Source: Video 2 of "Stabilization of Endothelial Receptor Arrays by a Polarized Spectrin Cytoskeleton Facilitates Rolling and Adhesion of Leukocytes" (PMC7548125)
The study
The authors use single-particle tracking in cultured human endothelial cells to ask how the cytoskeleton under the membrane, including spectrin, relates to the behaviour of surface receptors involved in leukocyte capture.

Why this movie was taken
It belongs to the tracking of CD44, a transmembrane glycoprotein, on the apical (upper) membrane of RF24 cells (immortalised human umbilical vein endothelial cells) activated with TNF-α. Single CD44 molecules are labelled sparsely with biotinylated anti-CD44 Fab fragments and streptavidin Qdot 655, so each bright spot should be one labelled CD44 or a few unresolved ones; Qdots can blink. Greyscale fluorescence, two panels side by side, unlabelled. The text compares cells given non-targeted siRNA with cells given siRNA against βI- and βII-spectrin; left is probably the non-targeted control and right the spectrin siRNA, but this is inferred from the figure order. Methods give acquisition at 33 Hz, with tracks of 30 s; the file has about 308 frames, and its exact time base is not stated. No clock or scale bar is visible.

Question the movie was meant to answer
How do single CD44 molecules behave over time on the apical membrane, and does this differ between the two conditions?

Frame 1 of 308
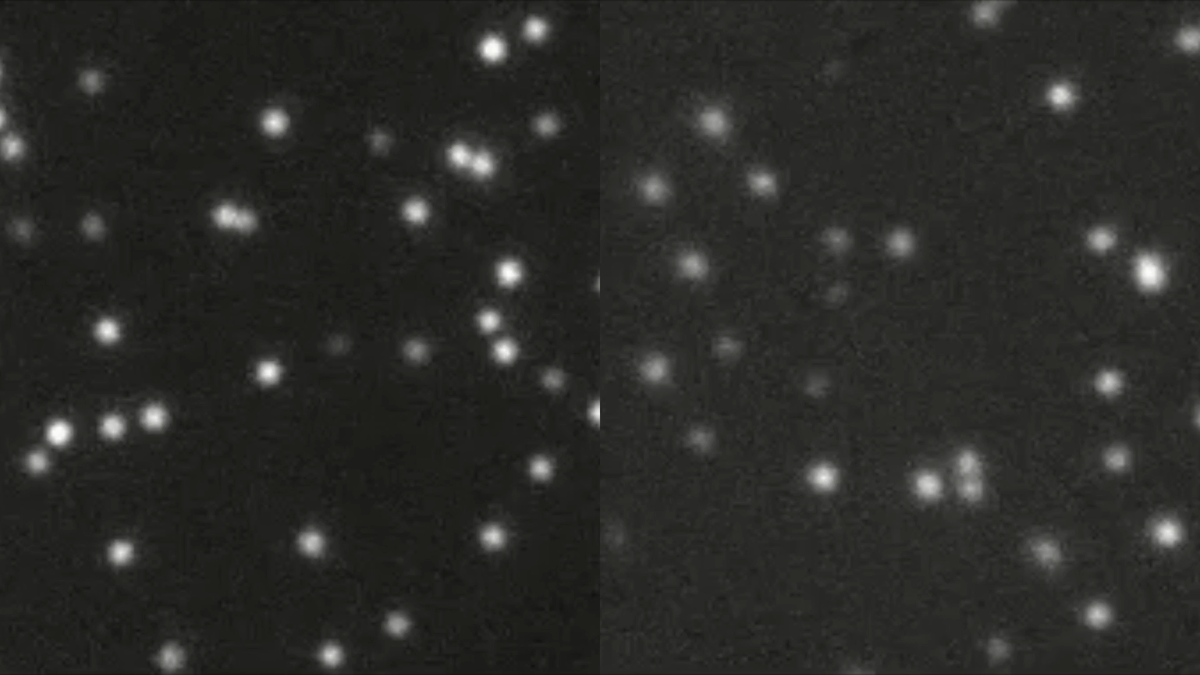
These endothelial cells carry CD44 in their apical membrane, the face that meets blood. CD44's outer domain binds hyaluronan, which helps capture leukocytes, while its short cytoplasmic tail can, from other work, attach to cortical actin through ERM proteins and to spectrin through ankyrin. Spectrin tetramers form an elastic mesh under the bilayer, so a receptor could be tethered to it, corralled between its filaments, or free to diffuse. TNF-α has put the cells into an inflamed state, in which holding receptors in place could matter for catching leukocytes. Removing βI- and βII-spectrin, probably in the right-hand cell, tests whether this mesh limits CD44's movement; if it does, the molecules there should roam further.

At the start, labelled CD44 is scattered over both membranes, mostly as well-separated spots. A few lie in touching pairs, which could be neighbours held together or chance encounters. The Qdots report only a sparse sample, so spot number says little about CD44 abundance. Dim spots may be Qdots caught mid-blink or membrane slightly out of focus, the latter likely where right-hand spots look broad and soft. CD44 is present on both surfaces, but a single frame cannot show whether it is free or confined.

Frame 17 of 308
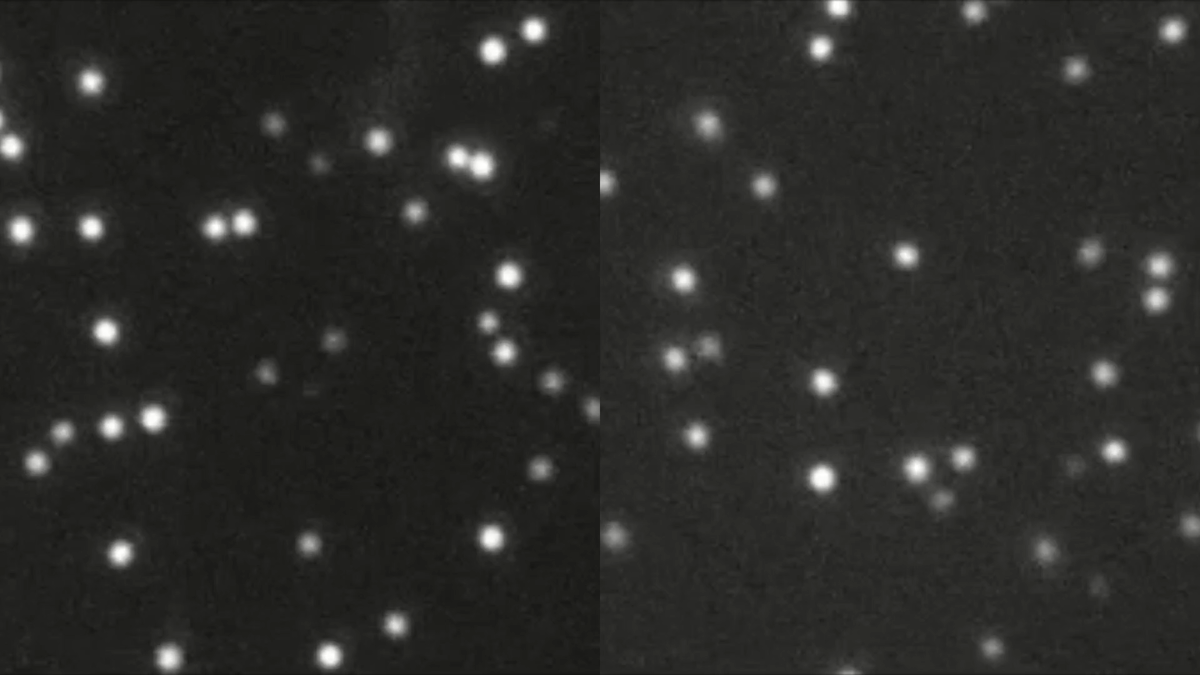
CD44 now separates into two behaviours. In the left-hand cell nearly every molecule holds its place, as expected if most are tethered or trapped in very small compartments. A clear exception is a touching pair in which one partner slides away while the other barely moves, so that pair was probably a chance encounter.

In the right-hand cell many molecules wander. One travels steadily to the edge of the field, a close trio keeps rearranging, and a single bright spot quickly resolves into two molecules. Their steps point in different directions while a few neighbours stay put, which argues for diffusion within the membrane rather than drift of the cell or stage. If this is the spectrin-depleted cell, losing the mesh has probably freed many CD44 molecules, while the still ones may be held by another anchor, such as ERM-linked actin. One cell per condition cannot exclude cell-to-cell variation.

Spots that dim or brighten in place are probably blinking Qdots, not CD44 leaving or arriving.

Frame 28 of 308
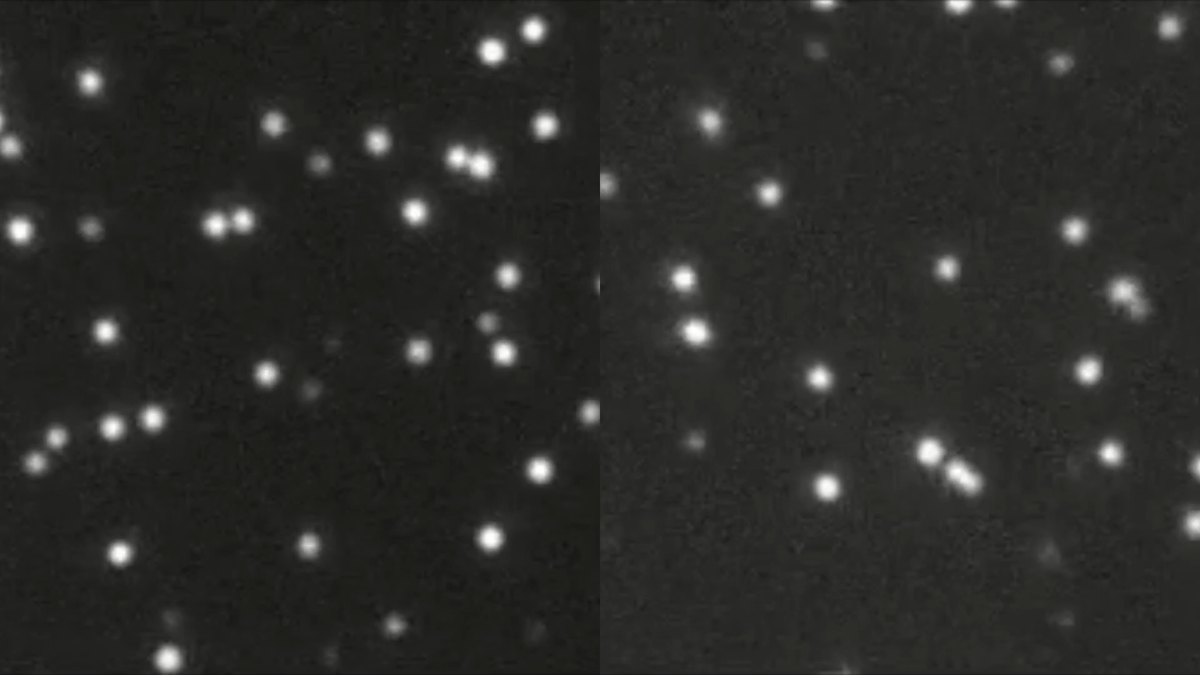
CD44 in the right-hand, probably spectrin-depleted cell keeps changing neighbours, so close contacts there look largely transient. In the rearranging trio, the dimmer molecule first overlaps one partner, then crosses the gap and ends beside the other, which suggests no lasting bond to the first. Another two molecules close up until they can no longer be resolved. Overlap only places them within the optical resolution limit and does not show binding.

One pair behaves differently: its members turn around each other and shift together, briefly showing only one spot, probably through blinking. They could share a small cluster or membrane compartment, but a short chance encounter fits too. A lone CD44 also wanders by about two spot widths, while others nearby hardly move, so mobility remains mixed.

In the left-hand cell, pairs keep their spacing and orientation, and several spots dim or brighten in place. Persistent anchoring or tight confinement would explain this; one molecule still creeps slightly toward its neighbour.

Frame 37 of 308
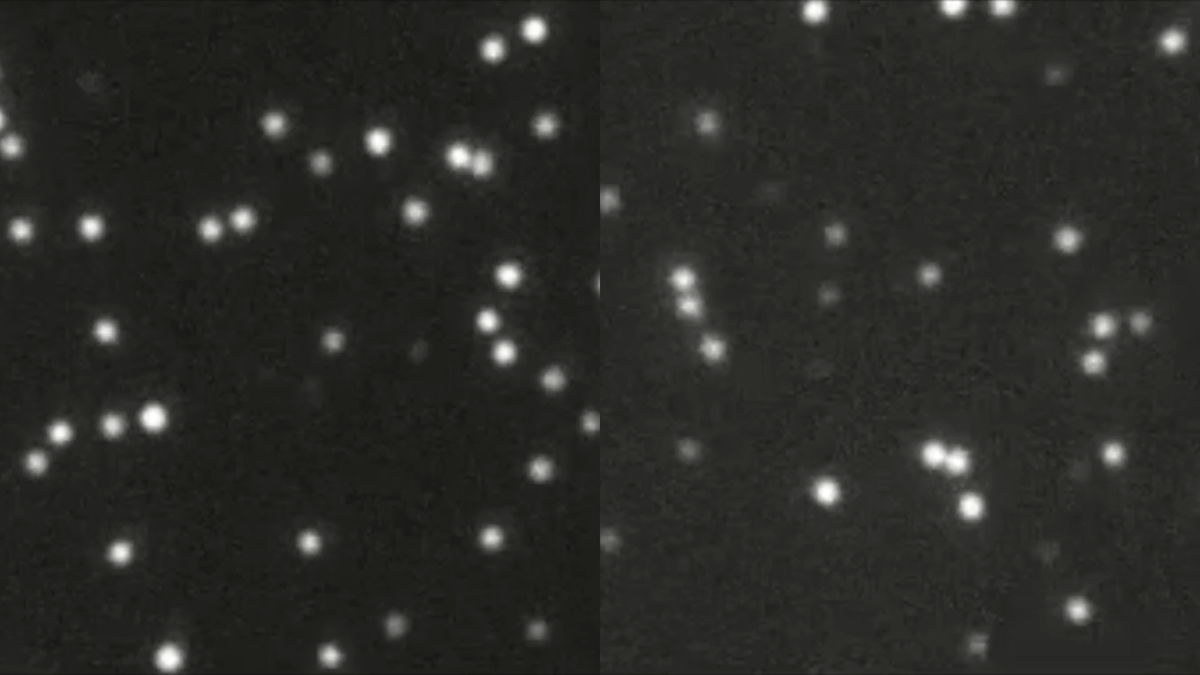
CD44 contacts in the right-hand, probably spectrin-depleted cell keep dissolving, which supports chance meetings of diffusing receptors over lasting clusters. The two overlapping members of the lower trio come apart: one moves off below while the other settles against the third. A bright spot near the left edge resolves into two molecules that part, one moving toward a neighbour that has not moved. The pair that turned around each other also separates, and one member drifts toward another CD44, so the shared cluster I suggested earlier now looks less likely. Several isolated molecules barely shift, so depletion would not have released every CD44; another anchor may hold these.

In the left-hand cell, CD44 stays in place apart from slight creeping, such as one pair widening a little. In another tight pair, one member goes dark and reappears at the same spot, as expected of a blinking Qdot on a receptor still held there. Such persistence fits tethering or tight confinement, though position alone cannot tell them apart.

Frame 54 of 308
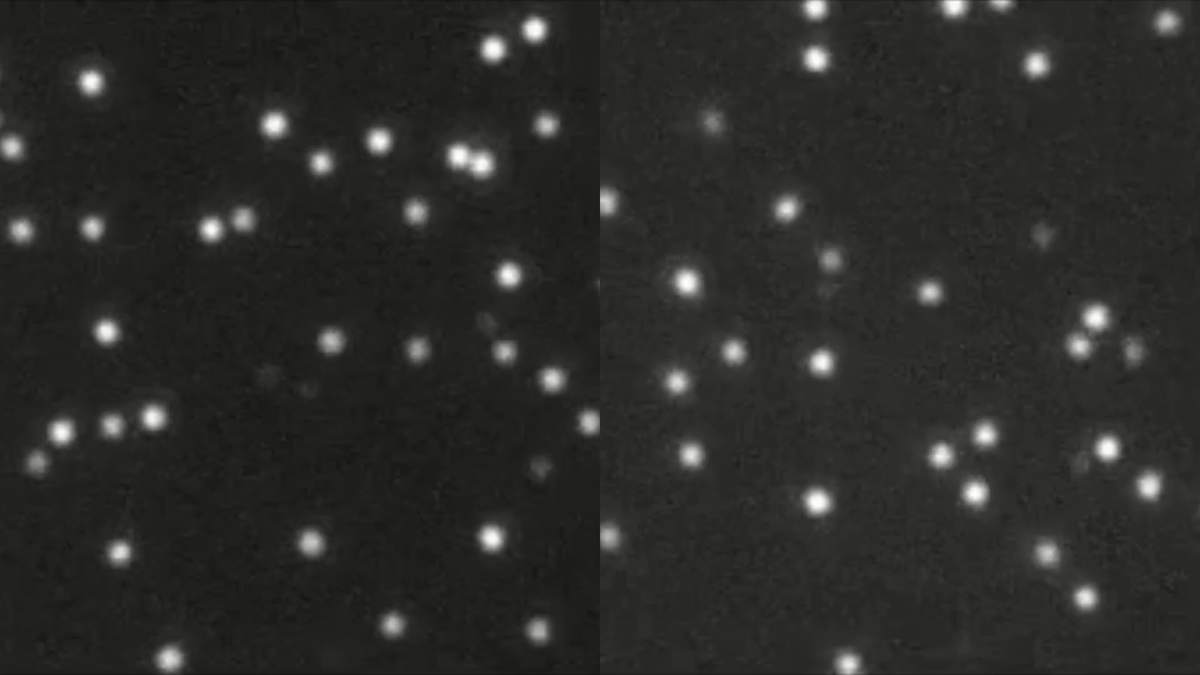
CD44 in the right-hand, probably spectrin-depleted cell continues to roam and swap neighbours, as expected of receptors that little holds in place. Of three molecules stacked near the left edge, the top one stays put while the middle one slides past the third and ends a few spot widths away, so unequal mobility persists even among close neighbours. The lower trio's touching pair opens up, and another molecule comes in from the right edge by small successive steps.

The upper trio is less clear-cut: its members overlap, part and rearrange, yet remain in the same small patch. They could share a loose compartment left by residual cortex, but slow free diffusion over so short a time would look similar, and overlaps make their identities uncertain.

In the left-hand cell, several Qdots darken or recover at unchanged positions. Their CD44 therefore stays put while unseen, strengthening the case for lasting tethering or tight confinement.

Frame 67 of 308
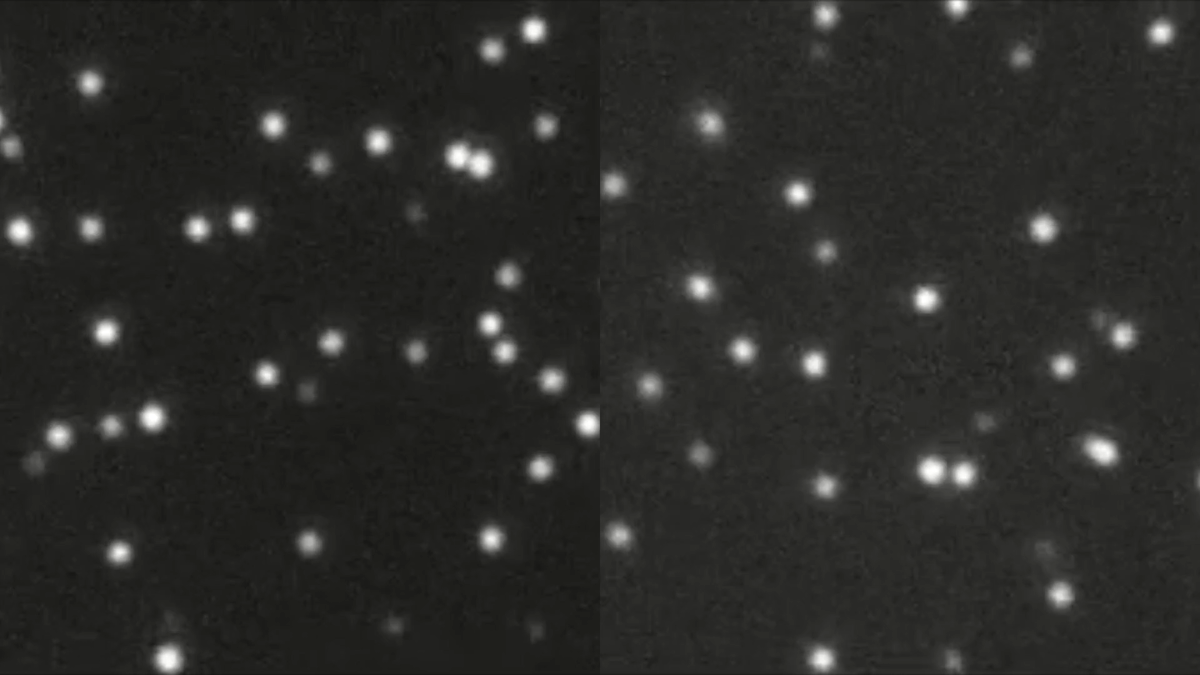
CD44 in the left-hand cell, probably the non-targeted control, remains held in place, but one molecule shows that the hold is not absolute. It keeps its position beside a neighbour for most of the interval, then shifts about half a spot width away late on while the neighbour stays put. Brief release from an anchor or a hop into an adjoining compartment could do this, though two closely spaced, alternately blinking Qdots might mimic it. Several other Qdots recover or dim at fixed sites.

In the right-hand, probably spectrin-depleted cell, CD44 keeps exploring. One molecule wanders out across the right edge, and one member of the upper trio moves away while the other two overlap and then partly separate, weakening my suggestion of a shared loose compartment. Another pair closes up, turns its axis and remains mostly unresolved: a short-lived association or shared confinement is possible, but so is chance overlap. Some molecules nearby hardly shift, so mobility there remains mixed.

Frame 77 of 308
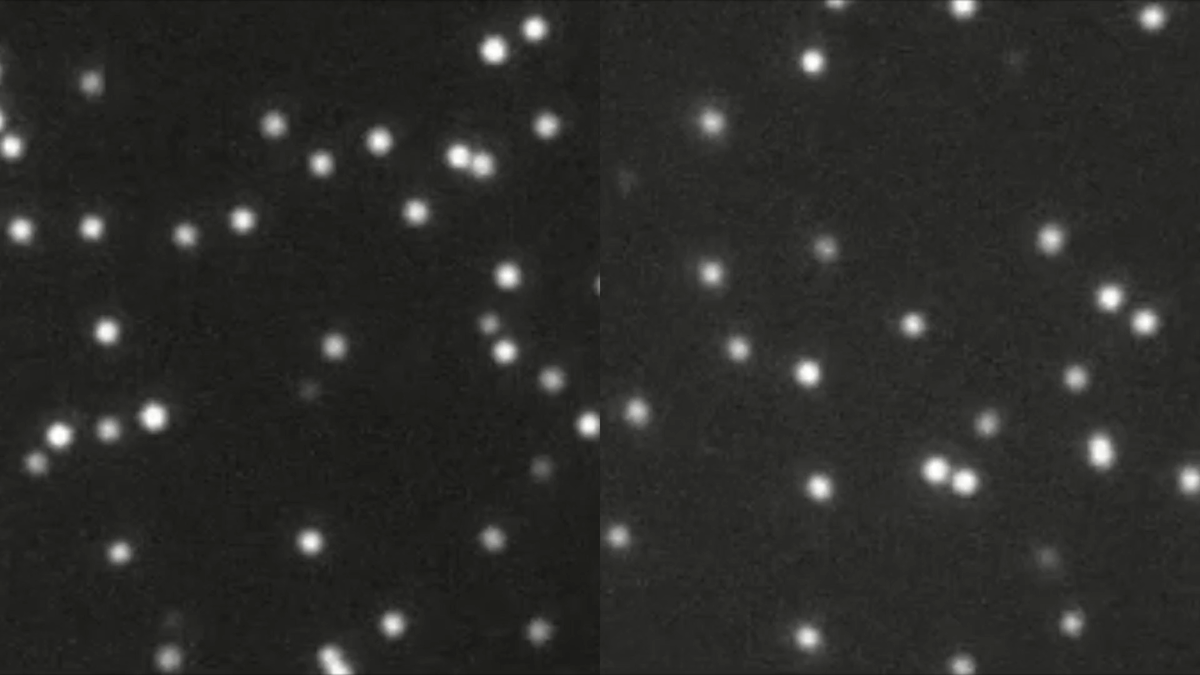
In the right-hand, probably spectrin-depleted cell, CD44 still moves freely enough for contacts to form and break. The two lower neighbours close until they overlap, turn around each other and part again by the end, so another contact proves transient. The mostly unresolved pair is more persistent: its axis turns but both molecules stay in the same small patch, making association or shared confinement somewhat more plausible, though not proven. One CD44 comes in from the right edge and then lingers just inside, while others shift about a spot width in differing directions, again arguing against drift.

In the left-hand cell, most CD44 remains held. One exception, probably the molecule that slipped before, moves about half a spot width further from its neighbour early on and then stays near its new position. Move-then-pause behaviour fits release and recapture, or a hop between compartments. Its neighbour darkens and recovers in place, and Qdots lost elsewhere are probably blinking.

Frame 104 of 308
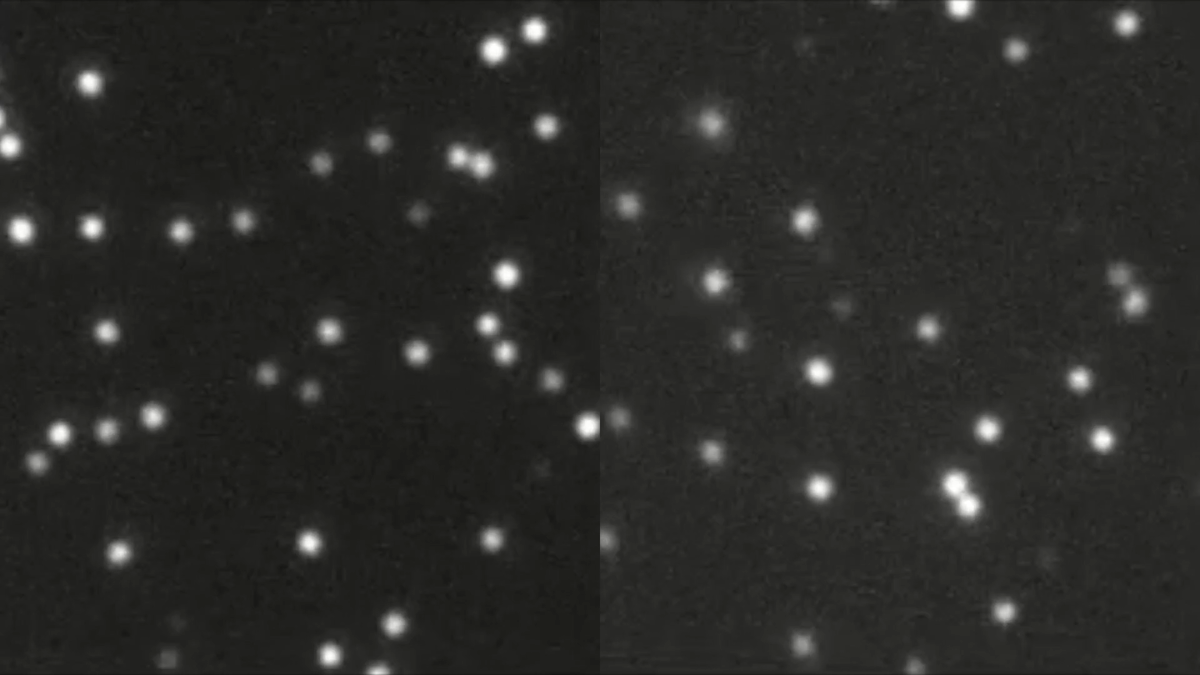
In the right-hand, probably spectrin-depleted cell, CD44 still roams, but some neighbours linger near each other. One molecule near the lower right goes dark, probably reappears nearby, then travels about two spot widths sideways. Another slides along the bottom edge, and the one lingering at the right edge leaves. The upper pair closes, becomes unresolved, then appears as two again. The unresolved pair opens, closes and ends as one spot within the same patch, so shared confinement or repeated association gains some weight. The lower pair opens to about one and a half spot widths, stays at that distance for some frames, then closes until the two touch again with their axis turned. Its first contact was therefore transient, but the partners did not wander far before meeting again, as slow diffusion in a small area would allow.

In the left-hand cell, most CD44 stays put. One molecule shifts about half a spot width early and then holds its new position, another move-and-pause consistent with re-anchoring or a compartment hop. Spots that newly light up and then keep their positions are probably Qdots recovering from dark periods, not CD44 arriving.

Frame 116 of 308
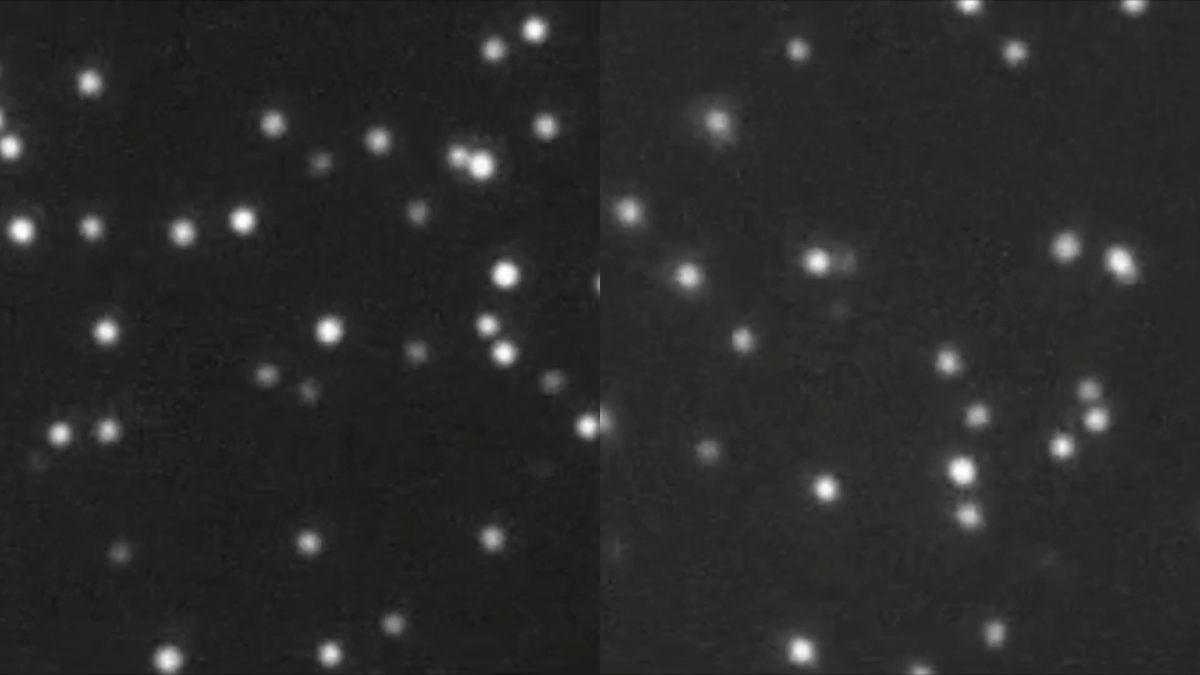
CD44 contacts in the right-hand, probably spectrin-depleted cell can re-form and still come apart. The lower touching pair turns until its axis is almost upright, then opens gradually into two separate spots, so the renewed contact was no more permanent than the first; slow diffusion or a weak association would both fit.

Nearby, one spot brightens, elongates and splits, and one molecule moves more than a spot width away while the other moves less. Probably a dark Qdot recovered while overlapping its neighbour, so this need not be a bound pair separating. Meanwhile the pair near the right edge closes until barely resolved and shifts as it does so, which could be association or chance overlap. Other CD44 molecules move about a spot width in different directions beside nearly stationary ones, so mobility stays mixed.

In the left-hand cell, CD44 remains held in place. One Qdot lights up, dims and recovers at the same site while several others fade, which is blinking on stationary receptors.

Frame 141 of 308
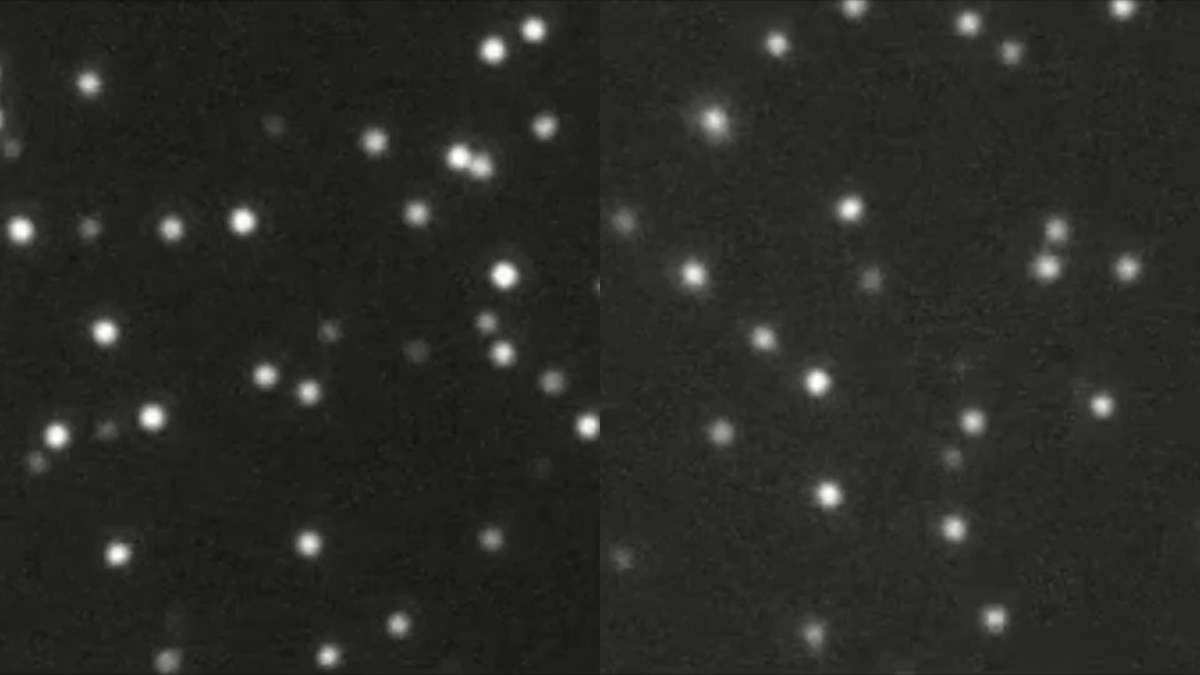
CD44 on the right-hand, probably spectrin-depleted cell exchanges partners, which favours chance encounters for one of its closest contacts. The barely resolved pair near the right edge turns and opens. One member slides across to a neighbour that has scarcely moved, the two merge into a single spot for a while, then they part along a nearly upright axis. My earlier option of a lasting association for that pair is now weaker, although identities are lost during the overlap. Another pair widens and turns, with the brighter molecule moving off about two spot widths. The lower pair closes up, then separates again. Several other molecules barely move, so another anchor may still hold them.

In the left-hand cell, one CD44 shifts about half a spot width early and then keeps its new position, again fitting a compartment hop or re-anchoring. Almost all others hold still while their Qdots blink; one lights up early and stays at that site, probably a recovered label on an already held receptor.

